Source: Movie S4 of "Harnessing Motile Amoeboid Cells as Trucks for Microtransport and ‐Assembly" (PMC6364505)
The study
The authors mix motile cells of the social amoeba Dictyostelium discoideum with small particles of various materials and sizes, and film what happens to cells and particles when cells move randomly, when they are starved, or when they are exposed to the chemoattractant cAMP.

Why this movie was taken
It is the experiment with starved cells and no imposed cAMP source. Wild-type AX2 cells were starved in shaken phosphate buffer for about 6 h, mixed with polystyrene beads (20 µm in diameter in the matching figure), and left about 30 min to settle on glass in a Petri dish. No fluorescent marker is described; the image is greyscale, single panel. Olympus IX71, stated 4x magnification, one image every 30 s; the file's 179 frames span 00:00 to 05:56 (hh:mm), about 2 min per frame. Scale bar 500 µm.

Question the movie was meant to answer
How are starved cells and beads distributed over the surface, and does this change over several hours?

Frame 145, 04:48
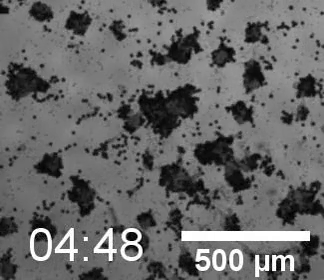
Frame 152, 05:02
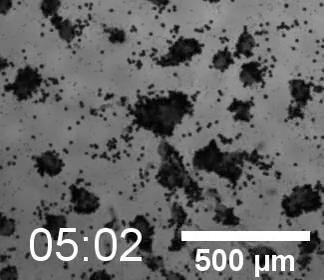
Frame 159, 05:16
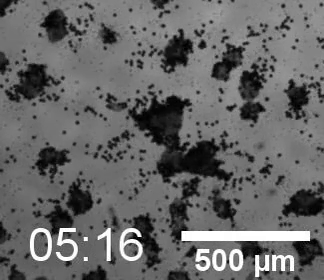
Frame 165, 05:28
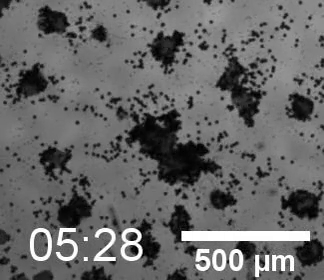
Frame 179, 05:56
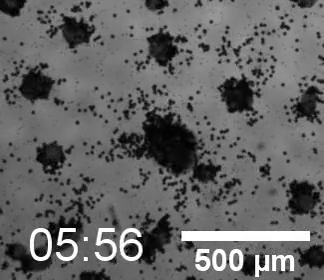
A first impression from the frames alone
Shed beads stop moving: a late switch from bead-collecting to bead-ignoring that also works as an internal drift control. Seen: from about 04:44 several isolated beads and pairs beside the central mass keep nearly the same place across many sampled frames. Examples are a pair above the mass from about 05:14 to 05:56 and a short row of beads beside it from about 05:14 to 05:24. Aggregates tens of micrometres away crawl, fuse and round up meanwhile. In the first hour almost every bead was being regathered. Inference: drift and convection are negligible late in the movie, which supplies part of the control the notes said was missing. The few cells left between aggregates no longer move beads, either because too few remain or because they no longer grip them. The movie may therefore contain a transition in cell-bead interaction, not just slower gathering. Bead identity is judged by eye in sampled frames.

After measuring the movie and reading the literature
Late stray beads move less as cells gather
As starving amoebae gather into mounds, 19 of 217 stray beads stay in place for the last 42 minutes while most still move; the slow-down is gradual and runs alongside the emptying of the open ground, so a switch to ignoring beads is not shown, though a weaker effect per contact is not excluded.

The test that would settle this came out mixed. If late beads move less only because they meet fewer cells, the outcome of each contact should not change. In my crude contact measure it does fall with time (lone beads, -0.9 log-odds per hour, interval -1.52 to -0.26; three of four fits exclude zero). Cells are 2-3 pixels wide here, so the movie cannot decide whether this is real.

As starved Dictyostelium cells gather into mounds, they leave beads on open glass. The first reader saw some lying still late in the movie, took that as proof of negligible drift, and proposed a switch from collecting beads to ignoring them.

The still beads are real. Nineteen of 217 beads at frame 158 keep their place to the end, against 0 of 1598 in six earlier windows starting at frames 1 to 101. Pasted still beads were recovered equally well early and late, and frozen compression blocks are rare. These beads rule out bulk drift late in this film. The paper already says that beads do not move without cell contact and supplies a bead-only control, Movie S2, which I measured as still to about half a micrometre.

'Shed beads stop' goes too far. Only about 40% of beads far from any aggregate are in place after 10 min. Of 65 linked to the end, 10 stay within 4 µm and 26 travel 20 µm or more.

A switch is not supported. Mobility declines gradually, better fitted by a line than a step, while the ground empties of moving specks that I take, without proof, to be single cells. The rate at which beads leave falls by about 40% per speck but rises per moving speck, so the two counts disagree about what happens per cell. Late beads beside a moving speck leave more often than others, 38 of 155 against 10 of 196; a stricter rule gives 6 of 62 against 5 of 165 (p = 0.07). At the very start the link fails: ground activity is highest yet beads move little.

My reading is that fewer encounters are the main cause (about 65%). A lower success per encounter may add to it, either because grip weakens, conceivable from known developmental loss of adhesion to glass, or because remaining beads are those cells failed to carry; only 24 of 44 collisions succeed in the paper. Seen: the gradual decline, in one movie. Untested: its cause. The nearest result is the source paper itself; what is left as new is a mobility curve it does not plot.

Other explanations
1. Each encounter becomes less effective because grip weakens (the reader's switch, or a graded form).
For: the falling time term in all four fits, excluding zero in three; rate per speck down about 40%; strict late contacts often fail, 0/7, 0/7, 1/17 and 3/14 lone beads leaving in frames 141-176.
Against: no step in time, and rate per moving speck rises. Late beads are still carried off. From frame 111 on, lone beads with a close moving speck leave in 38/155 cases against 10/196 without (p = 2e-7); the stricter rule gives 6/62 against 5/165 (p = 0.07). An all-or-none switch: about 3%. A graded loss of grip as main cause: about 12%.

2. Selection: late strays are the beads cells already failed to carry.
For: the paper reports 24 of 44 collisions ending in carriage; it would also give the falling time term. Against: many late strays do move. Not separable from rival 1 here. About 13%.

3. Beads stick more firmly to glass with time. Nothing measured for it; late beads still get moved. About 5%.

4. Compression or detection artefact. Frozen blocks under 1%, pasted still beads recovered 92-100%. About 2%.

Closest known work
Nearest, opened: PMC6364505 (source paper). Same: beads lie still without cell contact, move on contact, are sometimes dropped. Left as new: only the measured late fall in bead mobility in Movie S4.
PMC4172474 (opened at passages): cell-substrate adhesion falls at least 10-fold in the first 6 h of development. Makes weaker grip conceivable; measured on glass, and mostly before this movie begins.
PMC4184345 (opened at passages): some starved cells do not aggregate (2-3% in standard starvation, up to 15% otherwise). No beads.
PMC7081983 (title and opening only): loner cells as a heritable trait. No beads.
PMC11116446 (title and opening only): simulated passive particle moved by swimmers. Different system.

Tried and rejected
- First contact tests used background from frames before and after, so a leaving bead could create its own 'contact' signal. Their apparently clean contrast (34/87 leaving with contact, 0/113 without) was discarded; the repeat with past frames only is weaker.
- A first rate table used the wrong column, redone in a check. A check crashed, fixed in a check.
- Beads missed between two in-place sightings: 49% early, 8% late. Many early in-place matches are therefore coincidences, so early per-contact rates are not used.
- Dust-blob drift tracking was contaminated by passing objects; median bead step used instead.
- S8 and S10 viewed; bead size, geometry or objects differ, so not used as repeats.
- Not run: cell-resolved contact scoring in S4 (cells are 2-3 px) and bead-by-bead contact scoring in S1.

